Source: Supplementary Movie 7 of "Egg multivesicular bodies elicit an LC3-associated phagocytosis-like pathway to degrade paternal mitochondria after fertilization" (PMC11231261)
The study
The authors use live and fixed imaging of newly fertilized Drosophila melanogaster eggs, with mutants and maternal RNAi knockdowns, to ask what happens inside the egg to the mitochondrion carried in by the sperm. The sperm tail (flagellum) is about 1.8 mm long and enters the egg completely.

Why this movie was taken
To follow two proteins together in one living egg. The mother expressed two transgenes in her germline: Rubicon-eGFP (green), a component of a class III PI3-kinase complex, and mCherry-Atg8a (magenta), the fly LC3 homologue. No gene is knocked down. The sperm carries no marker with its own colour here. Confocal time-lapse of the anterior region of the egg; the dashed curve appears to mark the egg's edge. Left: merge, where overlap looks white; top right: Rubicon; bottom right: Atg8a. The clock (hh:mm:ss) runs from 0:00:00 to 1:08:04, with about 35 distinct images, so roughly 2 min apart. The matching figure gives times as minutes after egg laying and a 10 µm scale bar; the movie's bar is unlabelled.

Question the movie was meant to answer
Where are Rubicon and Atg8a in the early egg, including at the sperm flagellum, and how does each change over time relative to the other?

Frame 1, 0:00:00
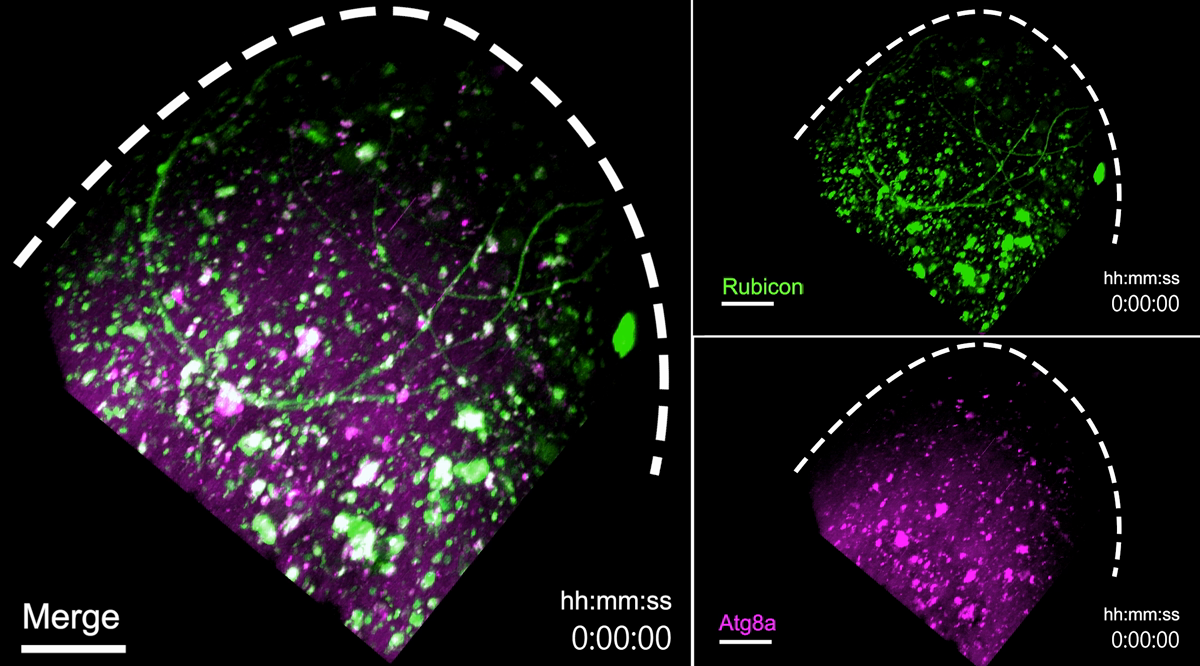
The fertilized fly egg is dismantling its maternally supplied vesicles while dealing with a huge foreign object: the sperm flagellum, 1.8 mm long, coiled in the anterior cytoplasm with the paternal mitochondrion running along it. In other cells, Rubicon joins a class III PI3-kinase complex that makes PI3P on endosomal or phagosomal membranes. That can lead to Atg8/LC3 being attached to those single membranes, as in LC3-associated phagocytosis, whereas Rubicon tends to restrain canonical autophagy. Watching both proteins therefore tests whether such a pathway acts on the flagellum, and in what order.

At this first time point Rubicon already lines long, smoothly curving, largely continuous strands looping through the cytoplasm. They are unmarked, but their length and coiling make them almost certainly the flagellum, probably with egg membranes gathered on it. Atg8a does not trace these loops comparably: it is spread through the cytosol and concentrated in puncta, with only scattered spots, a few short thin streaks and one large body touching the strands. Elsewhere, small vesicles often carry Rubicon alone, while many larger bodies carry both, so the egg has mature, Atg8a-bearing compartments available. The flagellum thus appears Rubicon-rich and Atg8a-poor; whether Atg8a follows remains to be seen.

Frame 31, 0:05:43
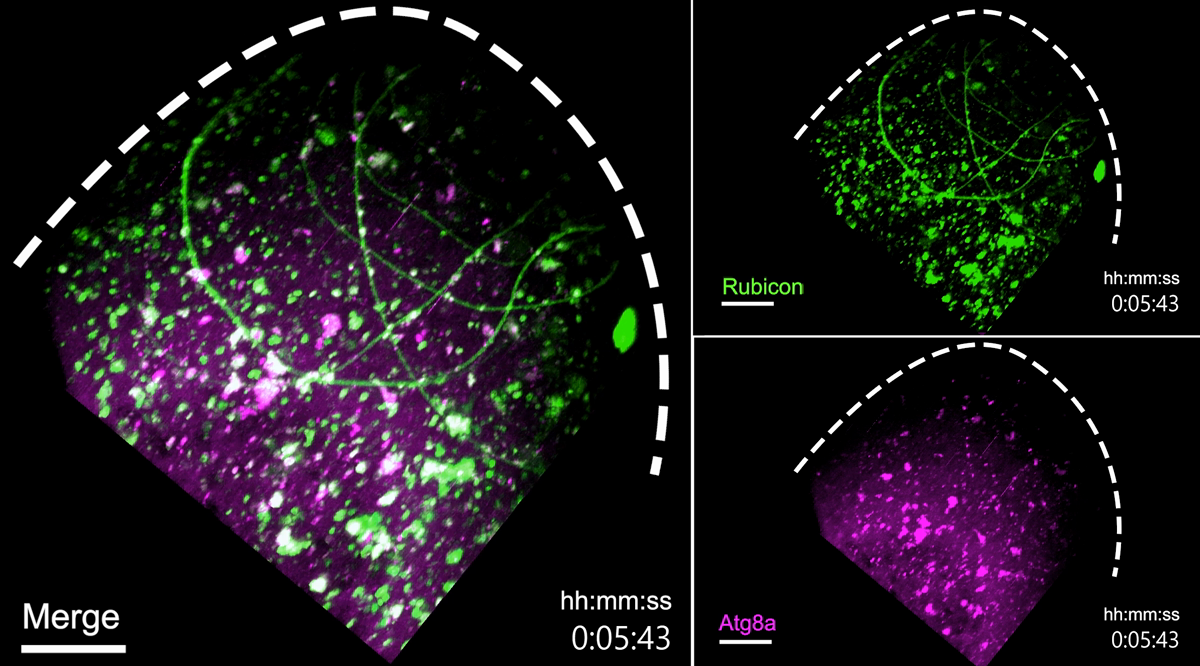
The flagellum now carries Rubicon as a more even, better-defined coat, while Atg8a still does not follow it along its length. The left-hand loop has become brighter and smoother, and a strand running from near the anterior edge down across the other loops, barely traceable before, is now clear. Rubicon may still be loading onto membrane along the flagellum, but the loops have also shifted, so cytoplasmic movement bringing more of the coil into the imaged depth could explain much of the gain.

Atg8a touches the flagellum only locally. Spots carrying both proteins bead several strands, and Atg8a-rich bodies cluster at the lower bend of the loop. These are probably maternal vesicles or autophagic compartments contacting the flagellum; whether any fuse with it cannot be told. A few thin, straight Atg8a streaks lie beside or away from the strands, so they do not amount to an Atg8a coat. Extensive Rubicon association without comparable Atg8a fits Rubicon arriving first, but does not yet show that Atg8a will follow.

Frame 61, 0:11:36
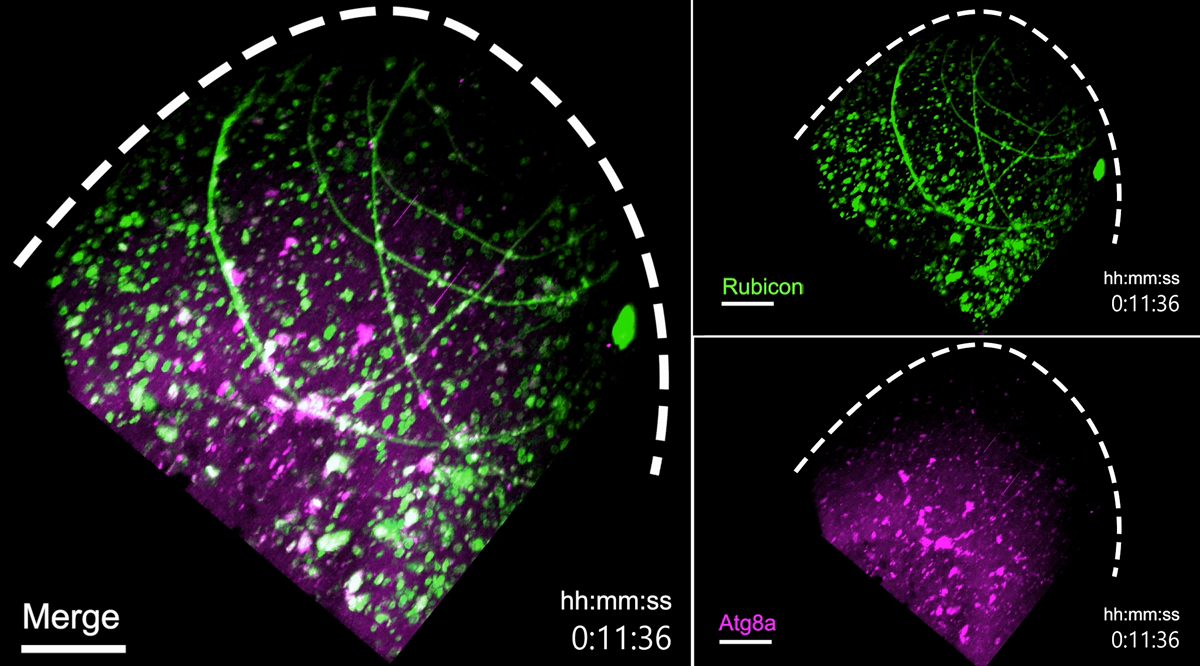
The flagellum now gains Atg8a along one stretch of its Rubicon coat, while the cytoplasm carries its coils along. The strand rising obliquely from the lower bend of the large loop carries a thin Atg8a line over nearly all of its traceable lower length and more weakly farther up, where six minutes earlier only about half of it showed any. Other strands with similar Rubicon carry Atg8a patchily, so recruitment is local. The large loop has straightened and swung inward, its lower bend lies deeper in the egg, and its Rubicon looks thicker and rougher, perhaps because more vesicles are docking, though its new position in the imaged depth could contribute.

The Atg8a-rich bodies at the lower bend have moved with the loop and now form a chain of bodies carrying both proteins along the adjoining strands. Travelling together suggests real attachment. The fine line continues beyond this chain, so attached compartments alone do not explain it; Atg8a attachment to membrane on the flagellum is the simplest reading. The straight, fixed Atg8a streak crosses the strands and is probably not flagellar.

Many small free vesicles now show Rubicon as rings, placing it on their limiting membrane, as expected for endosome-like compartments.

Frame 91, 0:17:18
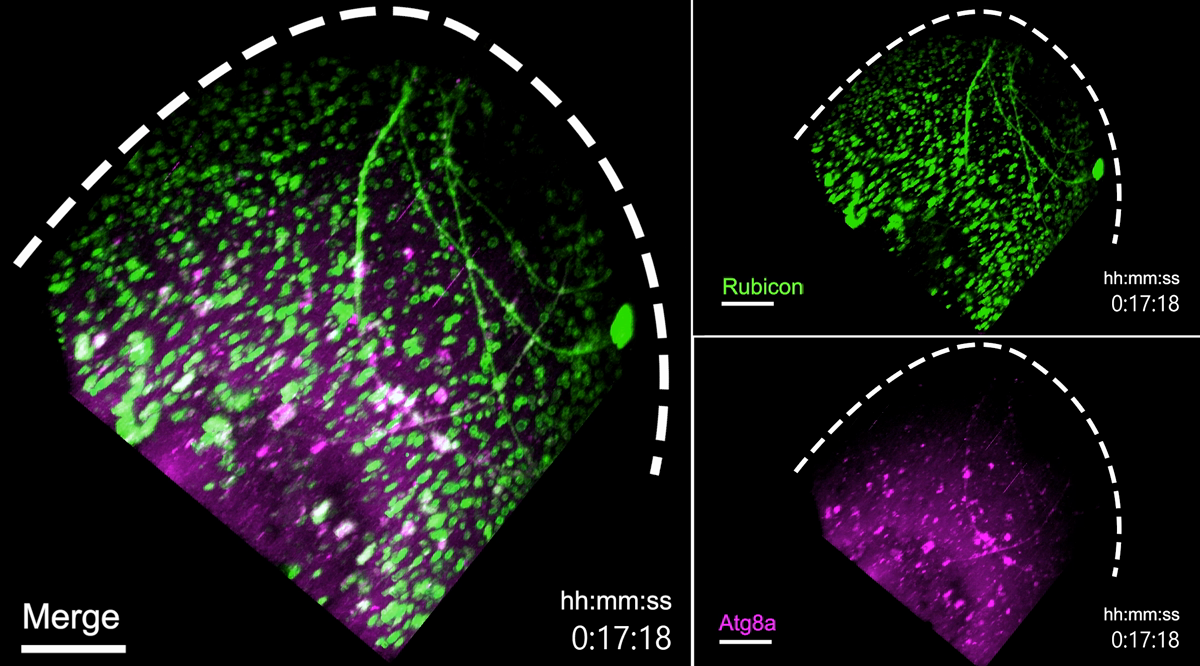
Atg8a now extends along long parts of the flagellum. A thin, continuous Atg8a line runs along a deep strand that is probably the oblique one marked earlier, carried deeper by flow. Its Rubicon is weaker than on the large loop. Atg8a also follows most of the upper part of the large loop and, as beads, a second strand near the anterior. A neighbouring strand with comparable Rubicon has almost none, so spillover from the Rubicon channel cannot explain the lines. Recruitment along the flagellum is therefore real but uneven, and it comes after the Rubicon coat.

Free vesicles change in the opposite sense: Rubicon-ringed vesicles now crowd the anterior cytoplasm, covering about half as much area again as before, but only about one in eight of the isolated ones carries Atg8a, against four in ten at the previous time. Vesicles may be losing Atg8a, or Atg8a-free ones may be arriving.

Cytoplasmic flow has swung the large loop farther inward and gathered strands toward the anterior. The loop's deeper end fades, probably by leaving the imaged depth, while bodies carrying both proteins still line up beyond it, consistent with lasting attachment. A deeper zone has lost many vesicles, suggesting redistribution by flow. The straight Atg8a streaks are parallel and have hardly moved, so they are not flagellar.

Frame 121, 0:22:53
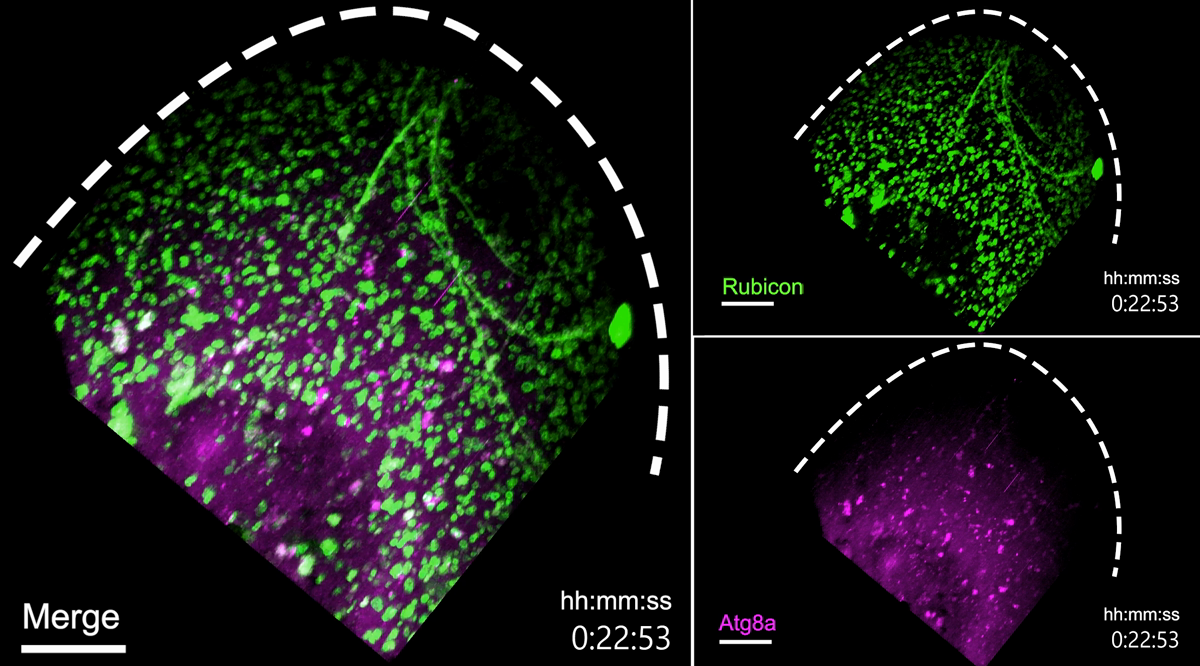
The flagellum still carries Rubicon, and Atg8a remains on parts of it rather than building up into a general coat. A thin Atg8a line follows most of the upper loop, more strongly than on free vesicles with equal Rubicon, so it is not spillover. The deep Atg8a line has shrunk to a short, faint remnant in about the same place, and the chain of bodies beyond the loop can no longer be recognised. The large loop now shows a shorter, fainter strand, and neighbouring coils have drawn into a loose bundle that vesicles crowd and partly obscure. Since the loop's deeper part has also dropped from view, movement out of the imaged depth explains the fading more simply than release of either protein.

The free vesicles have become an almost purely Rubicon-bearing population. They now show as gaps in the cytosolic Atg8a, and the share of Rubicon-marked area that also carries Atg8a bodies has halved since the previous time, from about 13% to 7%. Fewer large bodies carry both proteins. The vesicles may be excluding or shedding Atg8a, or mixed bodies may have been carried away.

Flow has probably slowed, since the vesicles look rounder, with many clear Rubicon rings; their earlier shared stretch was most likely drift during acquisition. The deep zone remains vesicle-poor, filled mainly with diffuse Atg8a.

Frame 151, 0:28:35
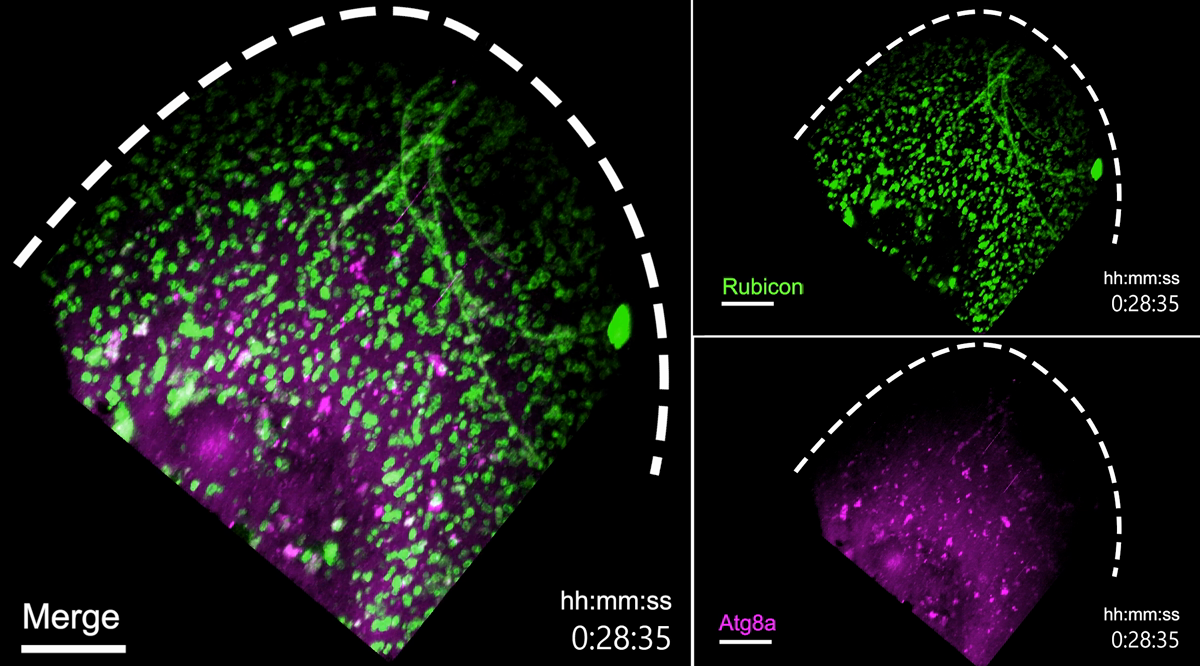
The upper loop of the flagellum now carries a clear Atg8a line together with its Rubicon, while most other strands still show little. The Atg8a line has swung with the loop, stands out more than six minutes earlier, and is much brighter than on free vesicles of equal Rubicon signal, so it belongs to the flagellum and is not spillover. The cytoplasm has again rearranged the coils: the loop that drew into the bundle slants more gently and crosses the other strands farther from the anterior tip, where they have fanned apart. The strand curving toward the egg's side has faded and looks more broken up, which leaving the imaged depth explains as well as Rubicon loss. The straight Atg8a streaks stay put as the strands move past them.

Free vesicles remain almost purely Rubicon-bearing, and cover slightly less of the anterior than before. Their shapes are about as round as at the previous time, so no new burst of flow is evident, although the coils have shifted.

The deep vesicle-poor zone has widened slightly, and the diffuse Atg8a patch within it looks rounder and more distinct. It may be a nucleus or the cytoplasm around one, but without a nuclear marker this is a guess.

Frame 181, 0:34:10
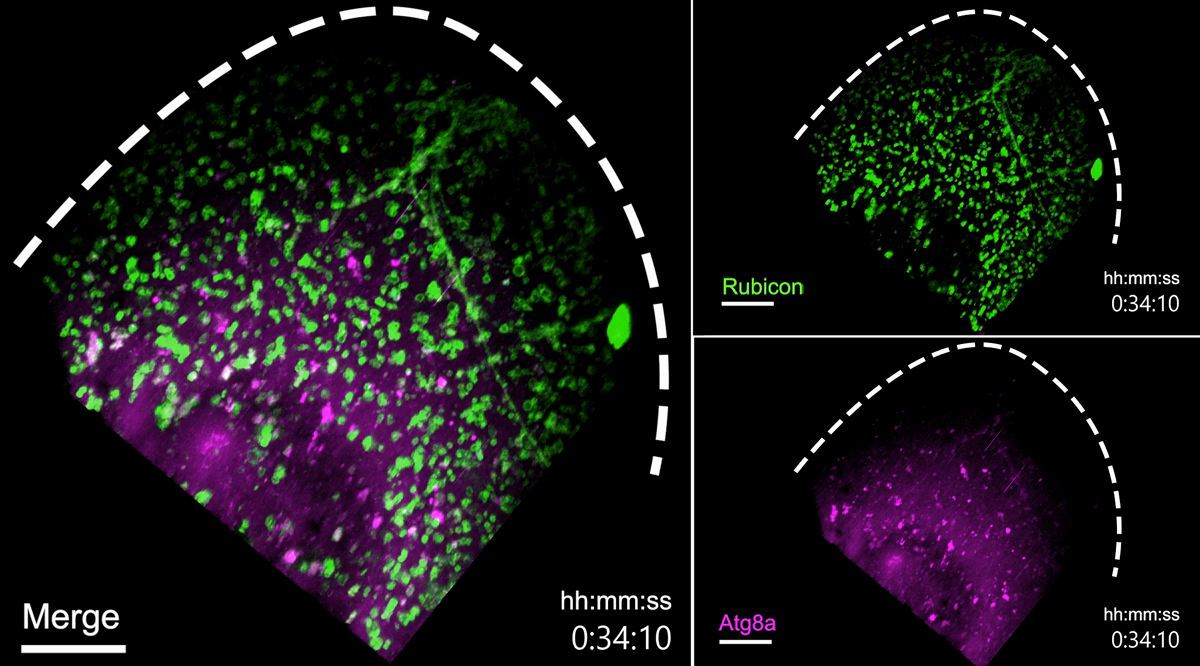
The flagellum's coils pull together again, and Atg8a stays with Rubicon on one of them. The loops that had fanned apart now merge into a Y: a thick anterior bundle, one strand running deeper into the egg, and a fainter, patchier branch where the large loop slanted. That branch keeps an Atg8a line, weaker and more broken than six minutes earlier; the deeper strand has only a trace. The curved strand toward the egg's side is almost lost among vesicles. Rubicon persists on the strands that stay in view, so movement out of the imaged depth still explains the fading better than general release, though local loss is possible.

The free Rubicon vesicles are starting to thin out across the whole field: the area they cover falls by about a quarter in six minutes, and by about a third toward the anterior. The loss is too widespread to be simple displacement within view. Vesicles may be fusing, losing Rubicon or sinking out of the imaged depth.

Flow has probably slowed, as most vesicles look round, and several Atg8a-rich bodies lie close to where similar ones were before. The deep zone has also lost Rubicon-rich clumps at its margin. The diffuse Atg8a patch has held its place there, and a fainter one shows near the edge of view. Stable, vesicle-excluding territory around a nucleus would fit, but this remains a guess.

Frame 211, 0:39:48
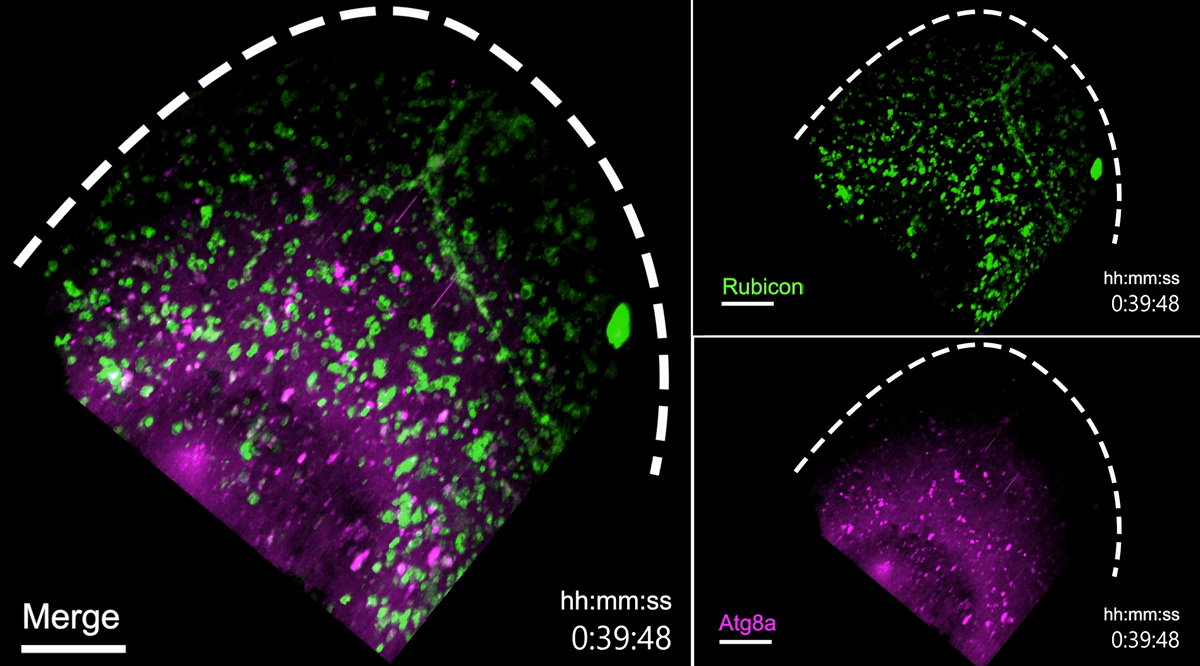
The flagellum is still Rubicon-marked, but less of its length can be followed, and Atg8a has not replaced it. The Y of strands keeps roughly its position, so flow has rearranged the coils little this time. The slanting branch has largely faded, with only a trace of its earlier Atg8a line near the branch point. The deeper strand looks rough and beaded, yet the part that persists is about as Rubicon-rich as six minutes earlier. Fragmentation, local release or movement out of the imaged depth fits this better than uniform dimming.

Free Rubicon vesicles go on thinning out: the area they cover falls by nearly another third, most strongly toward the anterior. Those that remain are hardly dimmer, so eGFP bleaching is unlikely to be the main cause. Cytosolic Atg8a has not dimmed in parallel, and small Atg8a-rich bodies with little Rubicon look more numerous among the vesicles. Some compartments may be losing Rubicon while keeping Atg8a, but individual ones cannot be followed across this gap. The straight Atg8a streaks are almost unmoved, still crossing the strands rather than following them.

The deep vesicle-poor zone has expanded, and its diffuse Atg8a patch is brighter, more compact and slightly deeper in the egg. A nuclear or microtubule-organised territory would fit, but remains a guess.

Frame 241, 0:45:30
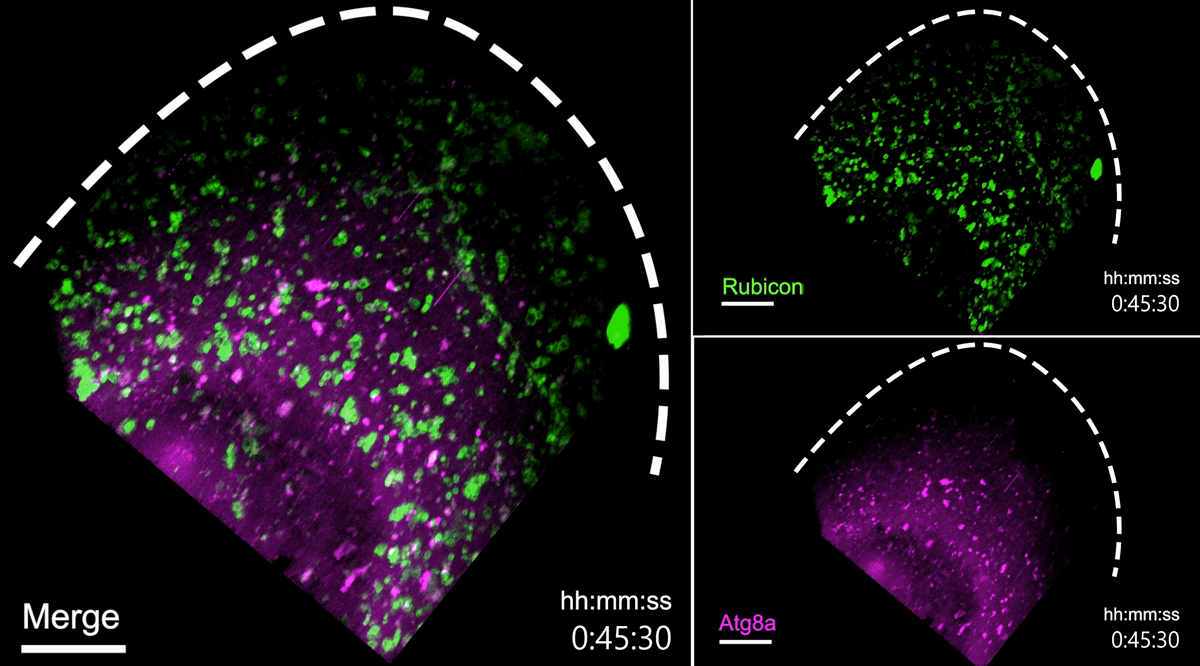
The flagellum loses much more of its visible Rubicon, and Atg8a does not appear in its place. The thick anterior bundle and the branch point of the Y have nearly dissolved into faint patches. Mainly the deeper strand remains, now as a thin, broken row of spots. Many nearby free vesicles stay bright with clear Rubicon rings, so eGFP bleaching does not account for the loss. The straight Atg8a streaks also remain nearly in place, arguing against the whole egg shifting, though they cannot report the depth of the coils. Rubicon may be leaving the flagellum, or the coat may be fragmenting, but coils moving out of the imaged depth would look the same.

Among the vesicles, Atg8a-rich bodies with little Rubicon remain prominent, some larger or clustered; only about a third of the area of such bodies now overlaps Rubicon. Local gathering or fusion, or Rubicon loss from mixed compartments, could produce this. Flow has reshuffled the Rubicon clumps. The deep zone stays vesicle-poor and its Atg8a patch persists, slightly softer.

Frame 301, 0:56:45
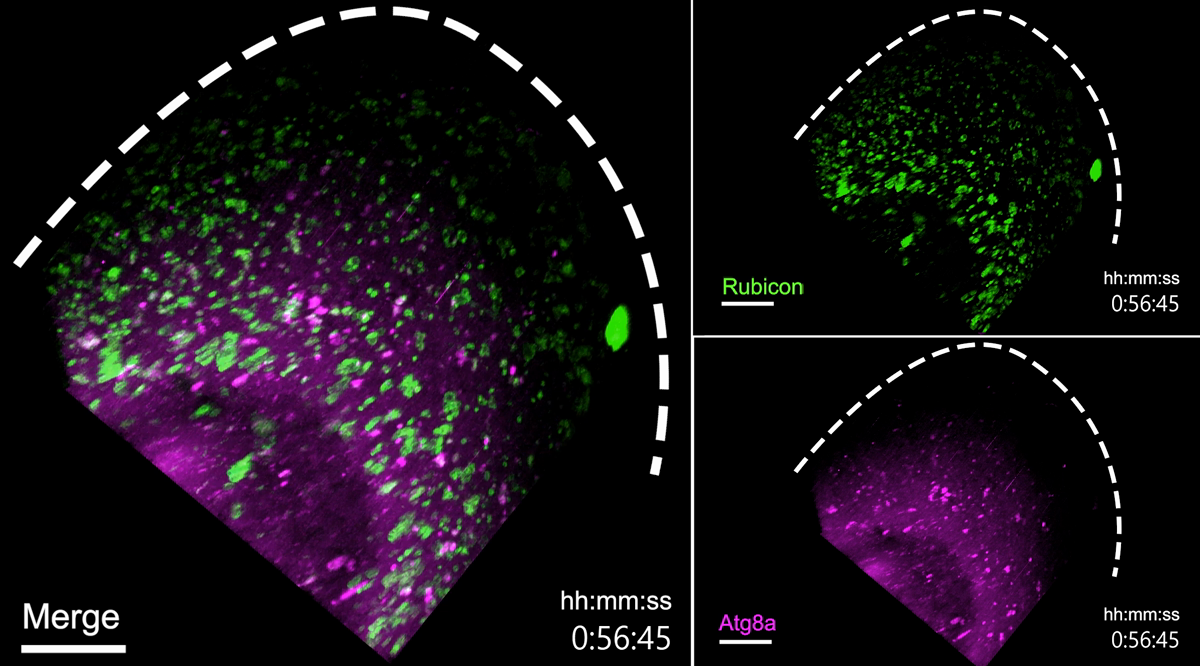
No Rubicon-coated flagellum can now be recognised in the imaged depth, and no Atg8a-coated one has taken its place. The last broken row of Rubicon spots was already gone about halfway through this interval, while nearby vesicles kept clear Rubicon signal. Coat breakdown or Rubicon release would fit, but coils carried out of view remain possible, so the expected handover to Atg8a is neither shown nor excluded.

Flow later picks up: vesicles that were round midway are now stretched along one oblique axis, most strongly in the deeper cytoplasm. The straight Atg8a streaks and the bright Rubicon body at the egg's edge barely move, so the cytoplasm is flowing rather than the whole egg drifting. In other fly embryos, the cell cycle drives such flows through cortical contractions.

A cluster carrying both proteins, flanked by Atg8a-rich bodies, holds together midway and through the flow, suggesting attached or slowly fusing compartments. The deep Atg8a patch briefly sharpened around a bright point, then became streaky. A centrosome or nucleus is one guess.

